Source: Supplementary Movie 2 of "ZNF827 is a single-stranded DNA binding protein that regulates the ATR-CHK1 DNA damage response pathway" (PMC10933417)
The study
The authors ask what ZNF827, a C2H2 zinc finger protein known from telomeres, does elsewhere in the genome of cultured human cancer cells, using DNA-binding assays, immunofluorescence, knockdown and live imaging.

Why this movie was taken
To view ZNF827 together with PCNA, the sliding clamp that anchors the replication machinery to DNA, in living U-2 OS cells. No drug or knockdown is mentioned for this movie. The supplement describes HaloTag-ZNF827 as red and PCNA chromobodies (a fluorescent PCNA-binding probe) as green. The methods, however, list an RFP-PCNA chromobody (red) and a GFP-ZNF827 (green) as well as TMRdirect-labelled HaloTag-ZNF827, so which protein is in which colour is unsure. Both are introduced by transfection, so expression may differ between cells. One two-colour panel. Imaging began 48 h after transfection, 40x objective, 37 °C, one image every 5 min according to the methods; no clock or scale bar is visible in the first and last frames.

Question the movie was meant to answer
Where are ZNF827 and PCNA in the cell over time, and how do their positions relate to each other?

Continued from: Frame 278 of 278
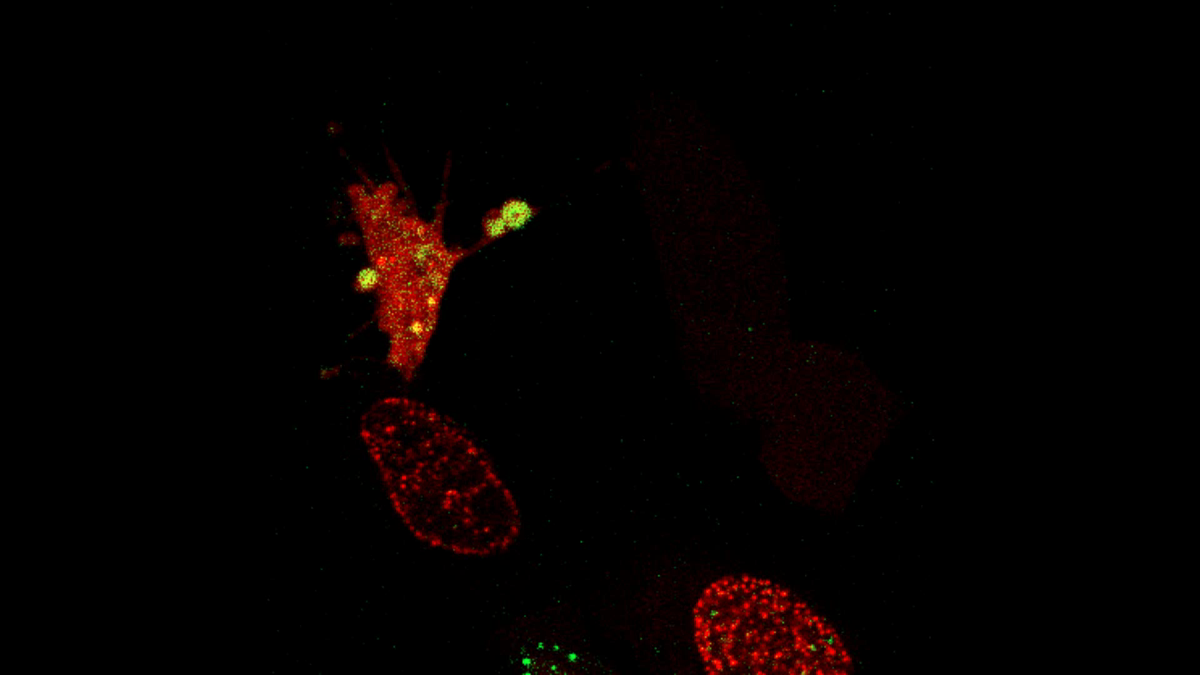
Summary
PCNA clamps gather at clustered replication forks as each cell copies different chromatin in turn. Times assume 5-minute intervals, and the marker assignment is inferred from this behaviour. The two starting nuclei moved from dense foci to a beaded rim or fewer, larger foci, then to few or none. The lower lost its foci by about 3.5-4 h; the upper had only weak spots by 8.7 h and then probably entered G2. ZNF827-like puncta remained there, and small PCNA foci built up on them from about 12 h, clearest at 15-20 h, before fading by about 22 h. At about 22.1 h this cell lost its nuclear boundary and rounded, and by 22.8 h it was cleft in two, very probably mitosis. Two neighbouring nuclei filled with forks at about 14 h, probably in early S phase. One reached a mid-S rim by 20 h, while the other remained denser. A cell rich in diffuse dominant marker migrated, protruded and retracted, then blebbed from about 22 h and fragmented, probably by apoptosis.

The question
The movie answers this partly. If the dominant marker is PCNA, its foci spread through nuclei, move to the rim and then disappear as S phase proceeds. ZNF827 forms sparse nuclear puncta that do not follow this sequence (frames 1-105, 174-278). In S-phase nuclei most lie beside or apart from forks. In the probable G2 nucleus the relation is much closer: in frames 161-240 more than 80% of the puncta carried clear PCNA, and about 70-80% of the PCNA foci carried ZNF827. Puncta in other cells, and specks outside cells, showed little PCNA signal, so bleed-through does not explain it. Overlap is still conditional, being weak before frame 150 and mostly lost after frame 246. In the paper's other movie, HaloTag-ZNF827 also forms sparse puncta, many on RPA32, which supports reading the sparse marker here as ZNF827. If the supplement's labels are correct, the roles reverse. Single optical sections, uneven expression and background specks also limit the answer, and overlap cannot show binding or function.

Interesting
First, in the probable G2 nucleus, PCNA at ZNF827-like puncta rose about threefold between frames 141-150 and 181-210, while the puncta themselves hardly brightened. PCNA may be recruited where ZNF827 already sits, perhaps for repair or ALT telomere synthesis. I am confident of the overlap and its growth, but not of its cause. Telomere and damage markers, EdU labelling and ZNF827 knockdown could test this.

Second, the same nucleus spent about 13 h between its last obvious S-phase foci and mitosis. In HeLa cells with a PCNA chromobody, G2 takes about 2 h [PMC3447815]. The last small PCNA foci cleared only about 15 to 20 minutes before the nuclear boundary was lost, so mitotic entry may have waited on whatever they mark, or entry itself may have removed them. Transfection or ZNF827 overexpression could also delay G2. A cell-cycle reporter, checkpoint staining and low-expression or knock-in controls would help.

Third, two neighbouring nuclei gained forks almost together, yet one reached the mid-S rim earlier. They may be sisters whose S-phase timing diverges. The difference at frames 243-278 is clear, but kinship is a guess. Tracking from mitosis with endogenously tagged PCNA would test it.

